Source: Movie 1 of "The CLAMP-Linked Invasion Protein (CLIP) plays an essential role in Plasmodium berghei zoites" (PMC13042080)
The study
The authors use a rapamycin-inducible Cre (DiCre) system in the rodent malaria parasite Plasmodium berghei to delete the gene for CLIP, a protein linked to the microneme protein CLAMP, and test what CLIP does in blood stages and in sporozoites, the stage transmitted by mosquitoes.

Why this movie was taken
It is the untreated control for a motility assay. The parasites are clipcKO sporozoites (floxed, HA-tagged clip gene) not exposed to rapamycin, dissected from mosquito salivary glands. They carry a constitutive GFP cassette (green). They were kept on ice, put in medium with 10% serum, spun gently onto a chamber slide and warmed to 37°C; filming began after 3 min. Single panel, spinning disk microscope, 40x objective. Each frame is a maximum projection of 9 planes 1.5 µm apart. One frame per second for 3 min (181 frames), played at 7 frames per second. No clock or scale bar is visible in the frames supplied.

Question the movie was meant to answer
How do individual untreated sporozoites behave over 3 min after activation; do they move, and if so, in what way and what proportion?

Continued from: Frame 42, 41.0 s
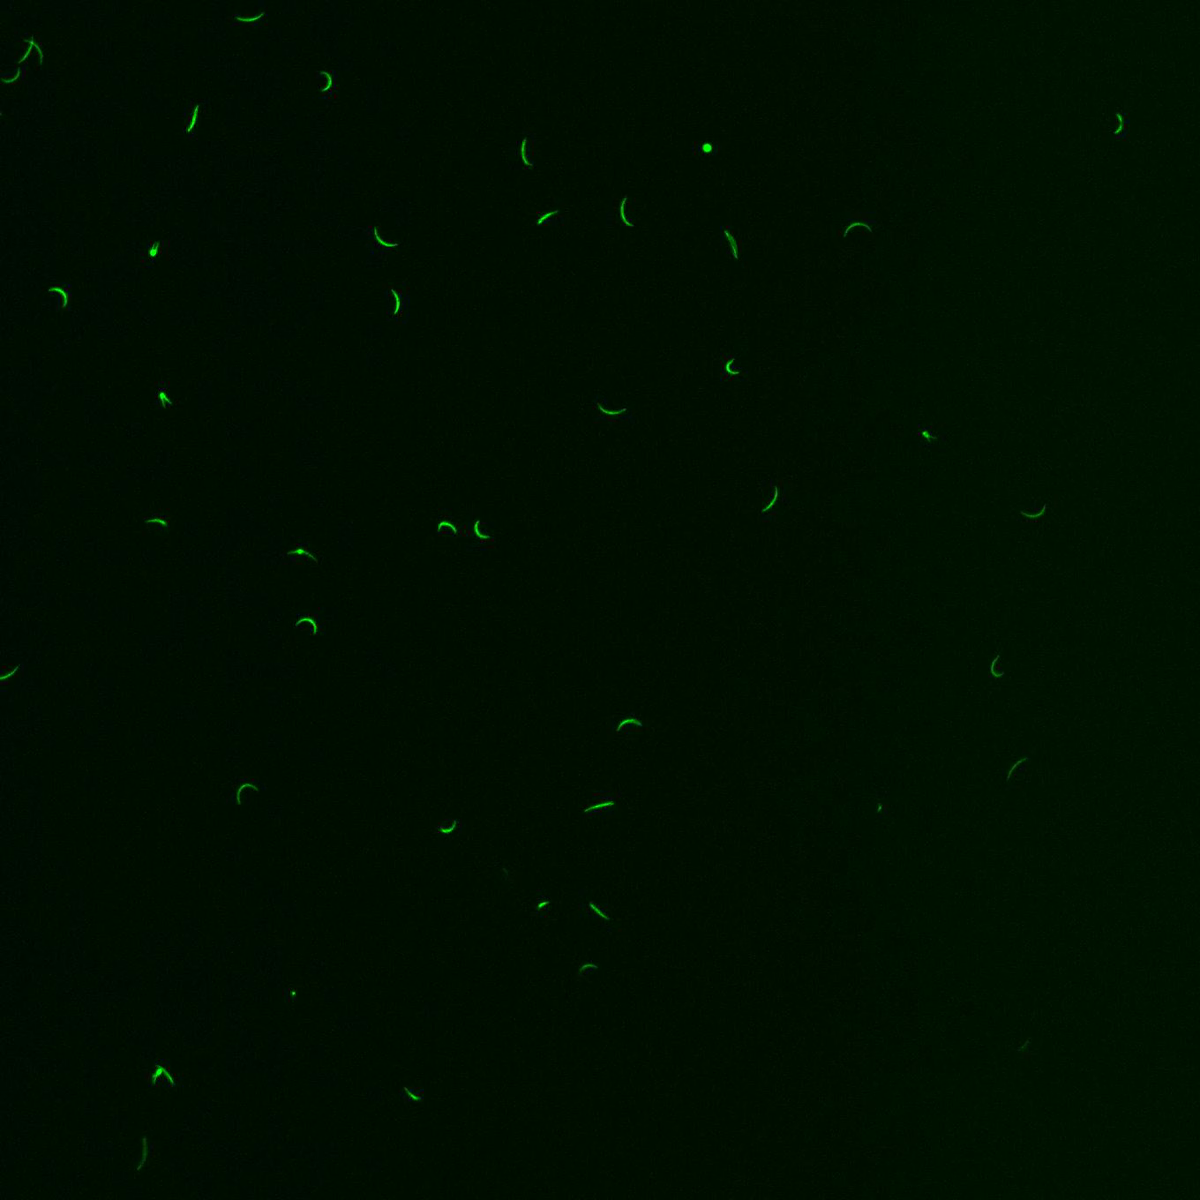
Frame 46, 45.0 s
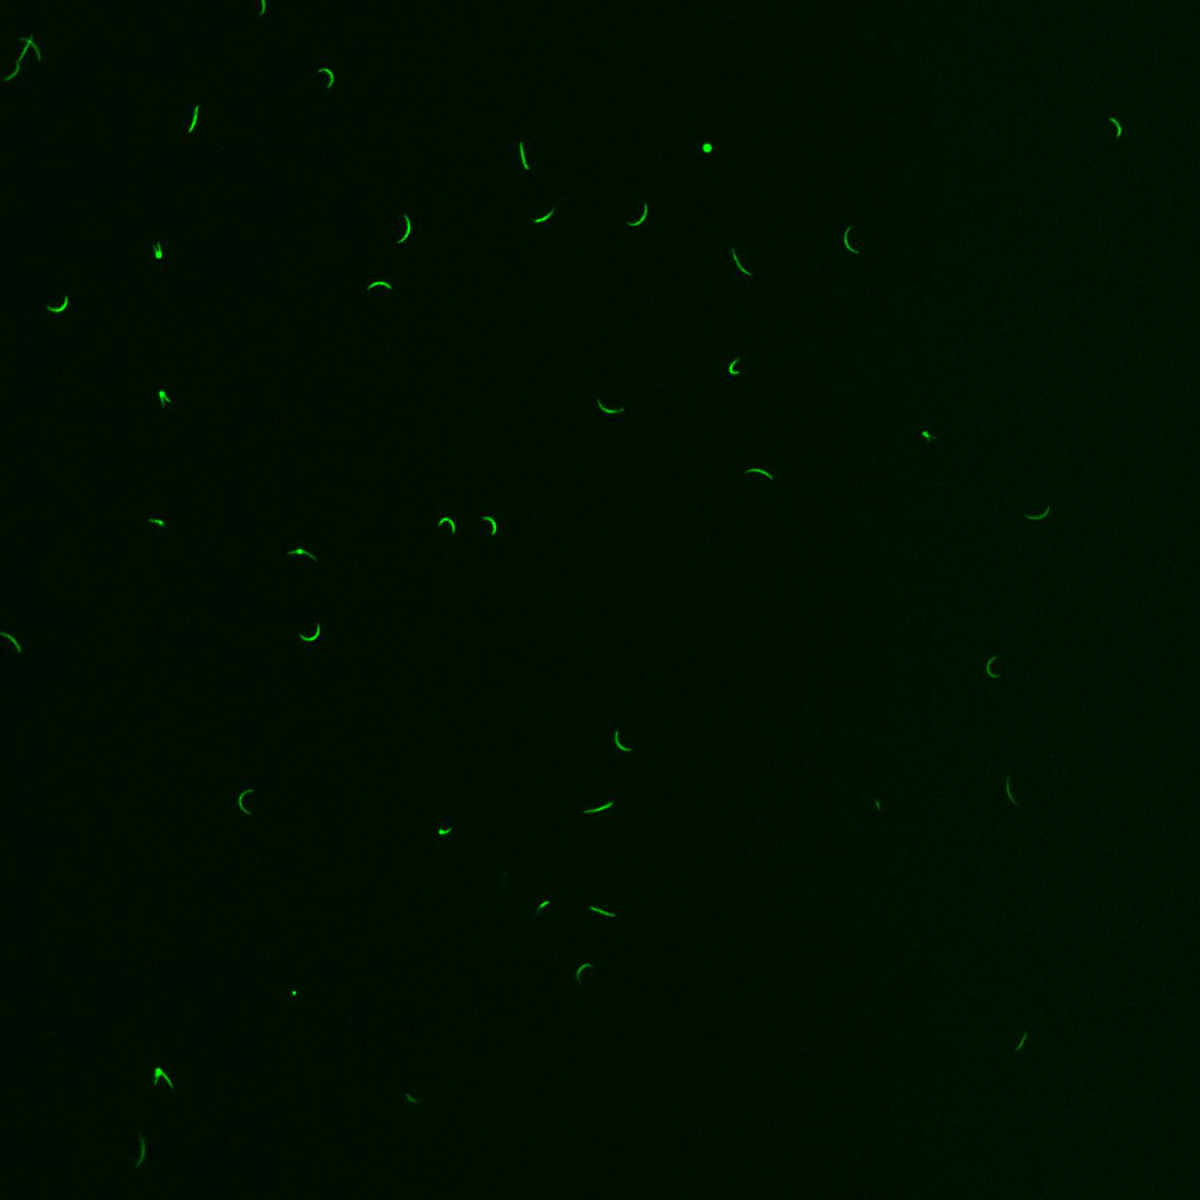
Gliding stays robust, with about 13 to 15 of some 40 visible sporozoites, still about a third, advancing counterclockwise where the sense is clear. The solitary circler and one near the left edge each cover about two thirds of a lap in 4 s. In the adjacent pair, the right cell makes about half a lap while the left barely shifts, extending its stall to about 12 s. Because both share the same warm medium, the stall is probably local to that cell, through unreleased adhesions or lost traction. Larger, more open crescents move along wider arcs, as expected if body curvature steers the path.

A straightened parasite slides forward and recovers its bend, probably rolling back onto its side. One crescent foreshortens toward a bright end and another shrinks and dims, probably tilting up or lifting off, while a faint cell brightens and lengthens, consistent with settling. Several short cells with one bright end remain anchored; one only swings its free part.

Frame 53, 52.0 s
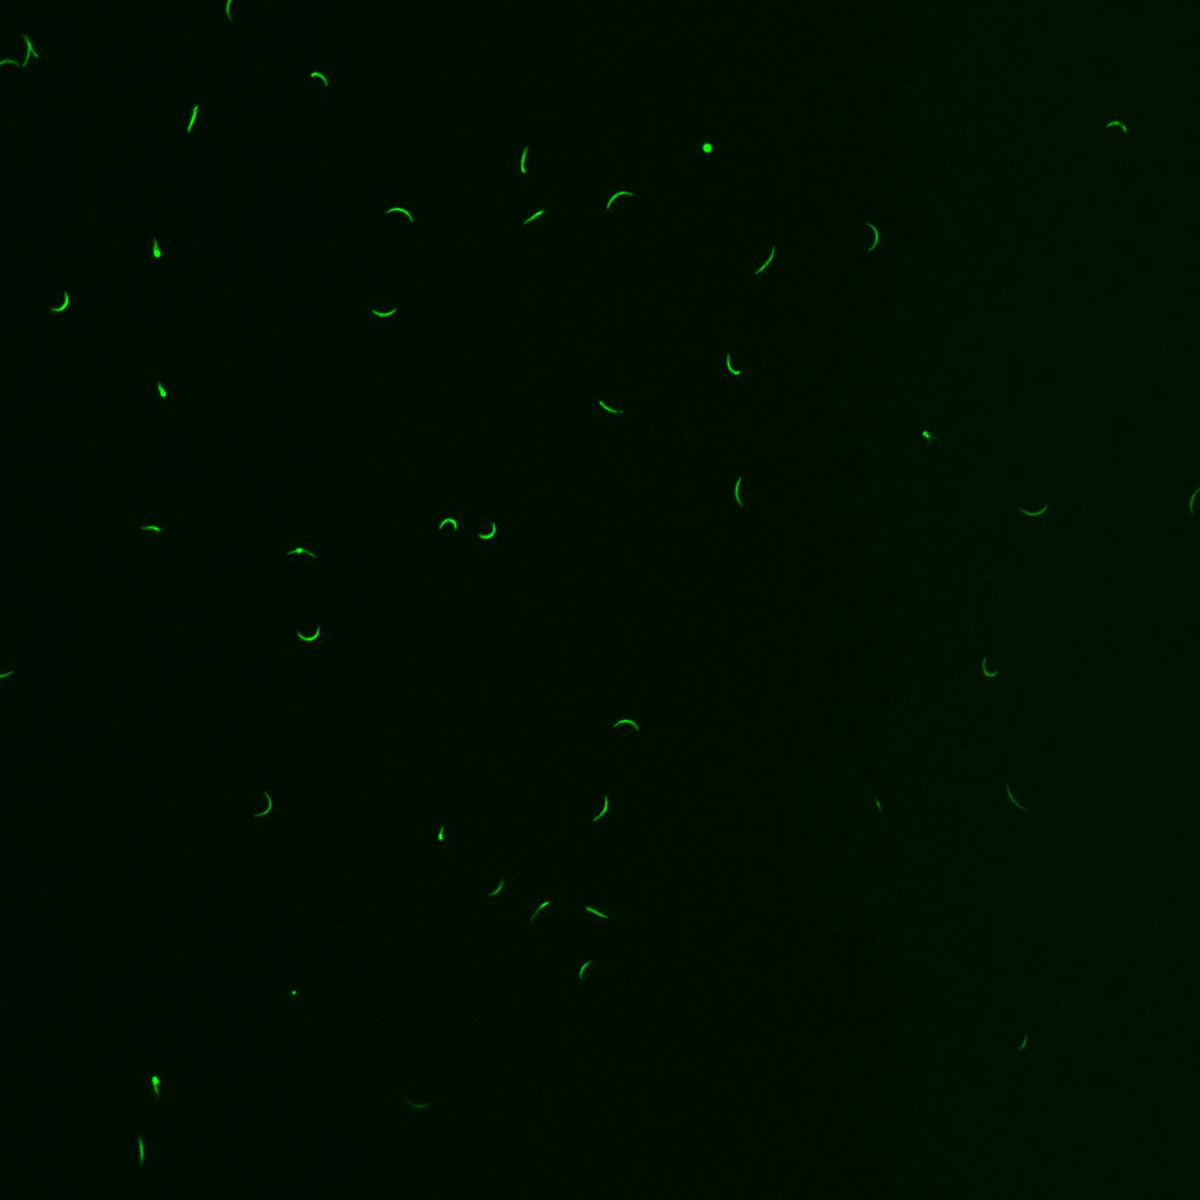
Gliding stays strong, with at least 15 of about 40 visible sporozoites, slightly over a third, advancing counterclockwise where the sense is clear. The solitary circler and the one near the left edge each complete about a lap in 7 s, and the right cell of the adjacent pair makes roughly three quarters. Its left partner remains stalled, now for about 19 s, yet keeps its flat, curved posture, so the failure is probably in traction or adhesion release rather than attachment.

Two neighbours show opposite phases of intermittent traction. One sweeps about half a lap by 50 s, then halts; the other barely moves until 50 s, then turns onto the next part of its arc. That staggered timing again favours control within each cell.

Settling continues: the faint parasite near the bottom brightens into a crescent. Several anchored, two-armed cells now appear as single stubs, so their arms were probably one free end waving during the z-stack. The round body remains inert.

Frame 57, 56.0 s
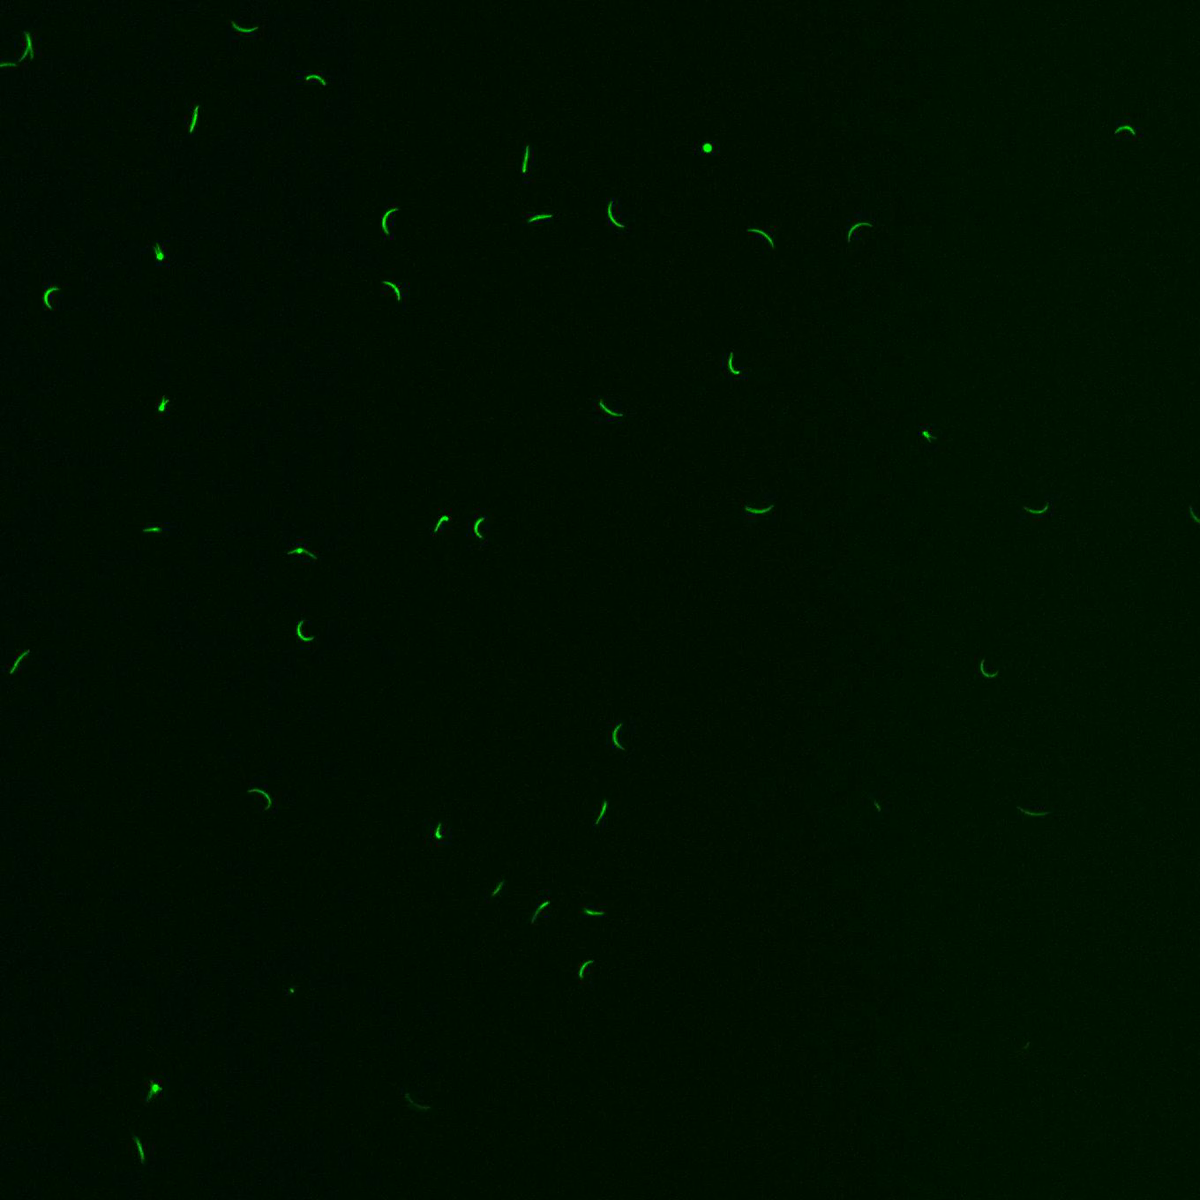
Gliding holds at about 15 of 40 visible sporozoites, so the warmed, untreated population is sustaining its motor output. The solitary circler makes roughly three quarters of a counterclockwise lap in 4 s; the right cell of the adjacent pair and the circler near the left edge each make just over half. More open crescents turn only a quarter to a third of a lap on wider arcs, and two more sporozoites glide further into view over the top and left edges.

The long-stalled left cell of the pair now changes posture: its even arch kinks, and by 56 s one arm has straightened behind a bright, hooked end while the cell barely shifts. The motor may be straining against a persistent adhesion, or one end may be lifting.

A stubby cell shifts steadily by about half a body length while its free part swings. Its neighbours do not drift with it, so a tilted parasite can probably travel on a small contact, and bright-ended stubs are not all fixed. A faint cell nearly vanishes, consistent with lift-off.

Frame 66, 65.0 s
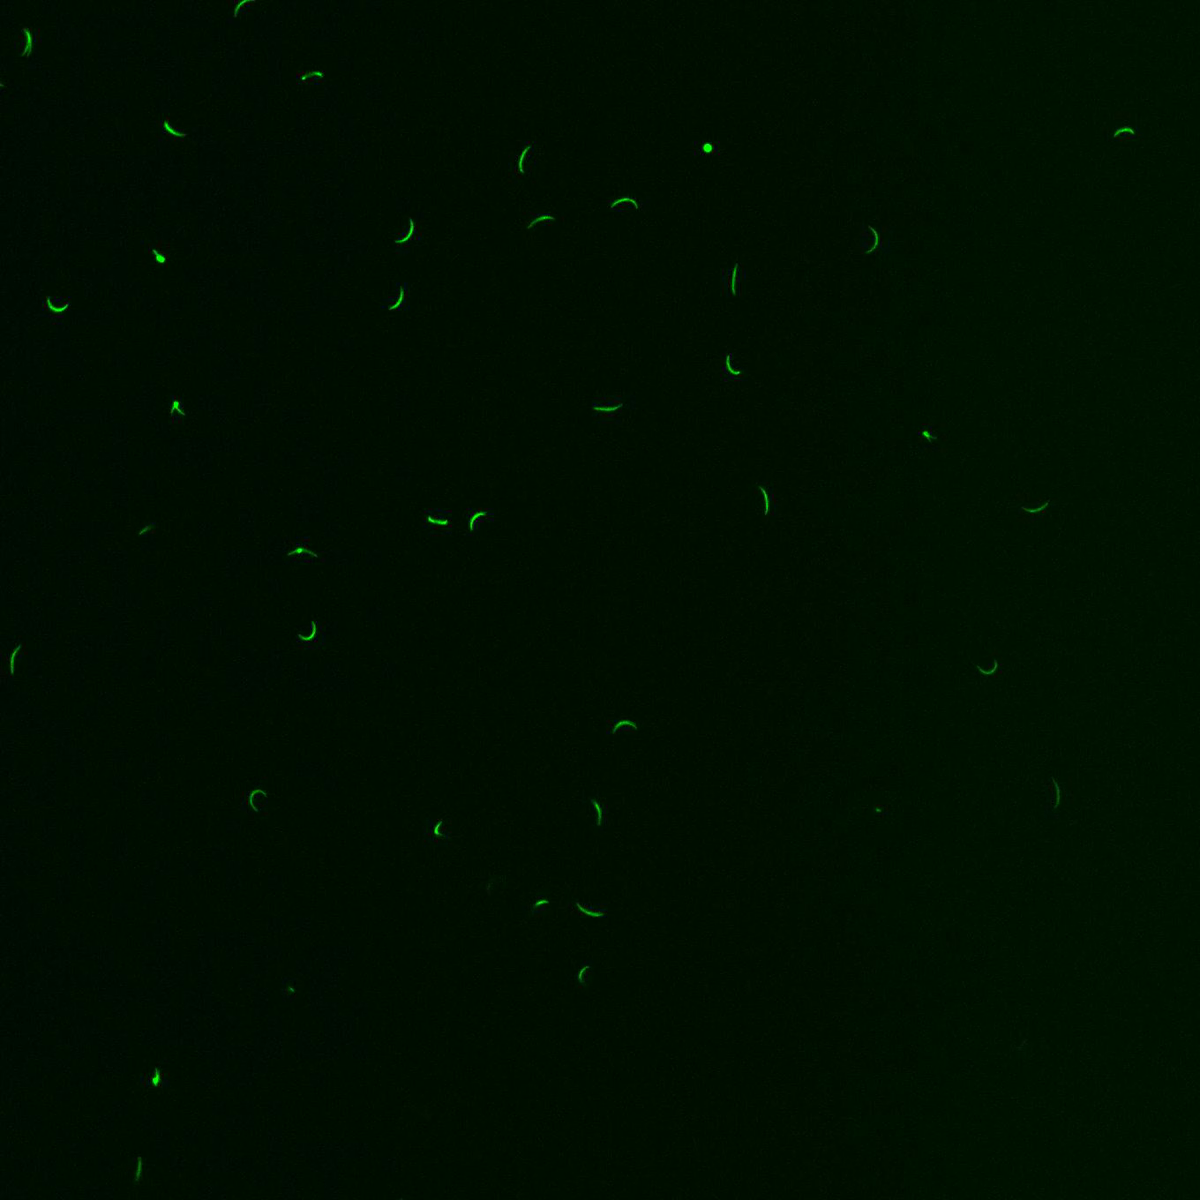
Gliding remains steady at about 14 of some 40 visible sporozoites, while traction keeps switching within individual cells. The circler near the left edge completes about one and a quarter counterclockwise laps in 9 s, and the right cell of the pair nearly one. A tight circler beside them, however, advances only about a quarter lap and barely moves from 58 to 62 s. A wide-arc cell does the reverse, holding still until 60 s and then sweeping about a quarter lap, as if adhesions had released late.

The stalled left cell of the pair straightens and then reverses its curve almost in place, so it probably rolled over without regaining traction.

One parasite that had looked straight curves again and follows about a third of a lap clockwise. It is a clear exception to the usual handedness, perhaps because it settled on its opposite side.

A wide-arc glider straightens after 62 s, probably rolling onto its edge. Two faint cells fade out, consistent with lift-off, and a two-armed stub travels another half body length.

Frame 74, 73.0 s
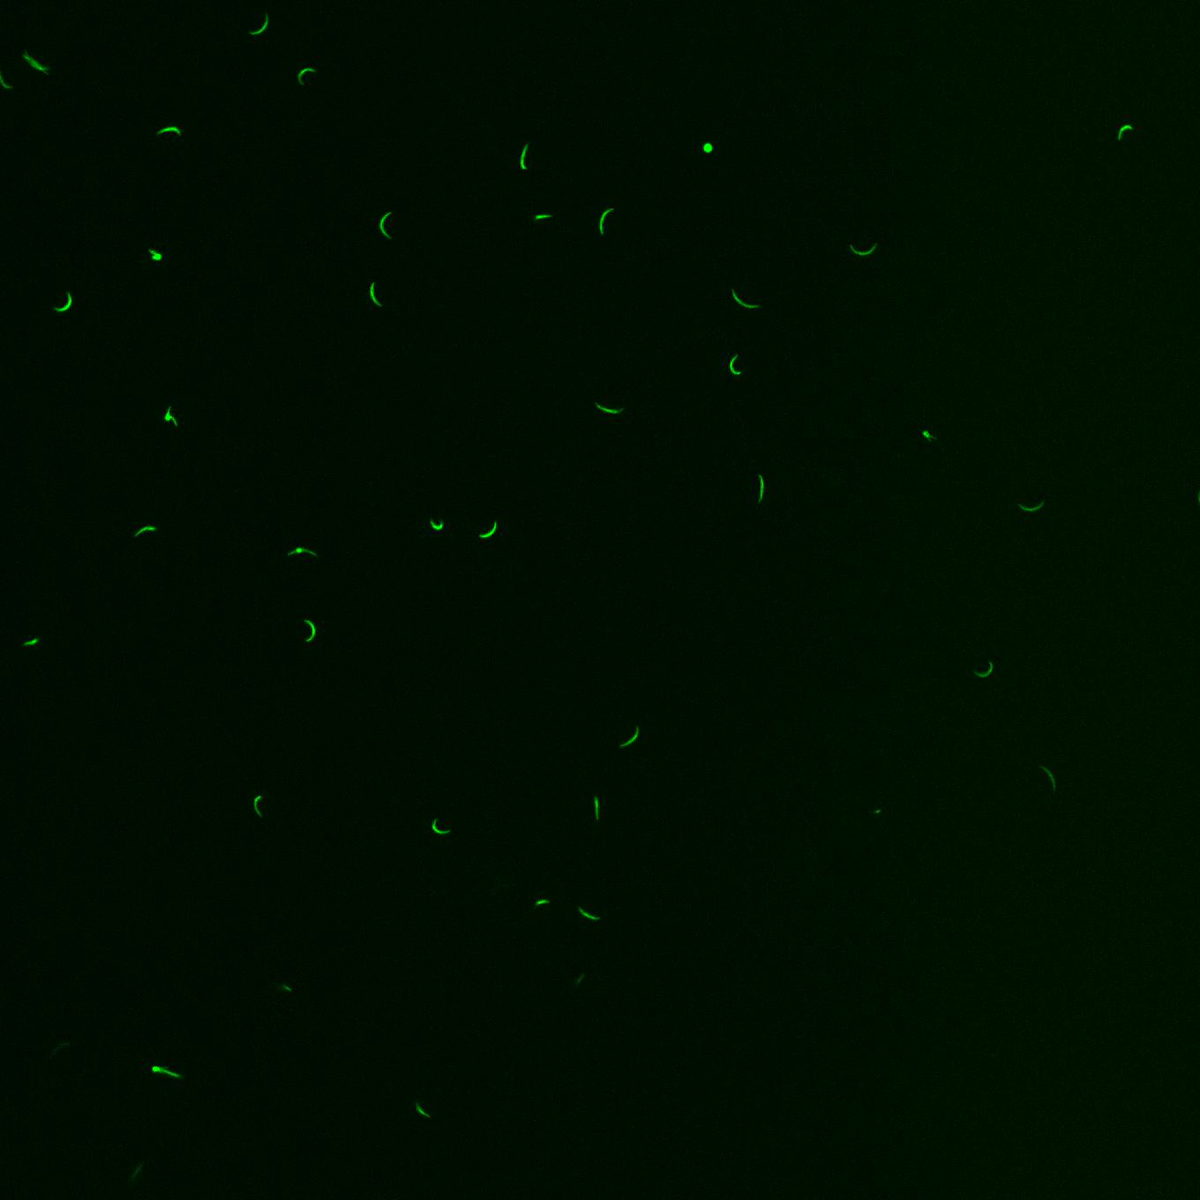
Gliding continues in about 13 of some 38 visible sporozoites, still roughly a third. Speeds still diverge: the circler near the left edge completes slightly over one counterclockwise lap in 8 s and another makes about three quarters, while the right cell of the pair slows to about half. Two wide-arc neighbours turn almost in step through more than half a lap, probably by coincidence since other cells do not keep that rhythm.

The pair's left cell regains its arch by 68 s, then foreshortens to a stub by 70 s without travelling. Its failure now seems to include loss of full-length contact, probably with one end lifted.

Orientation is reversible elsewhere. A straight parasite recovers its bend by 72 s and advances; another shrinks to a point at 68 s and reappears with reversed curvature, probably after flipping. One near the left edge sweeps clockwise, then shortens, probably tilting up. Two cells fade as if lifting off, while a faint one brightens and a new one appears near the bottom, consistent with settling.

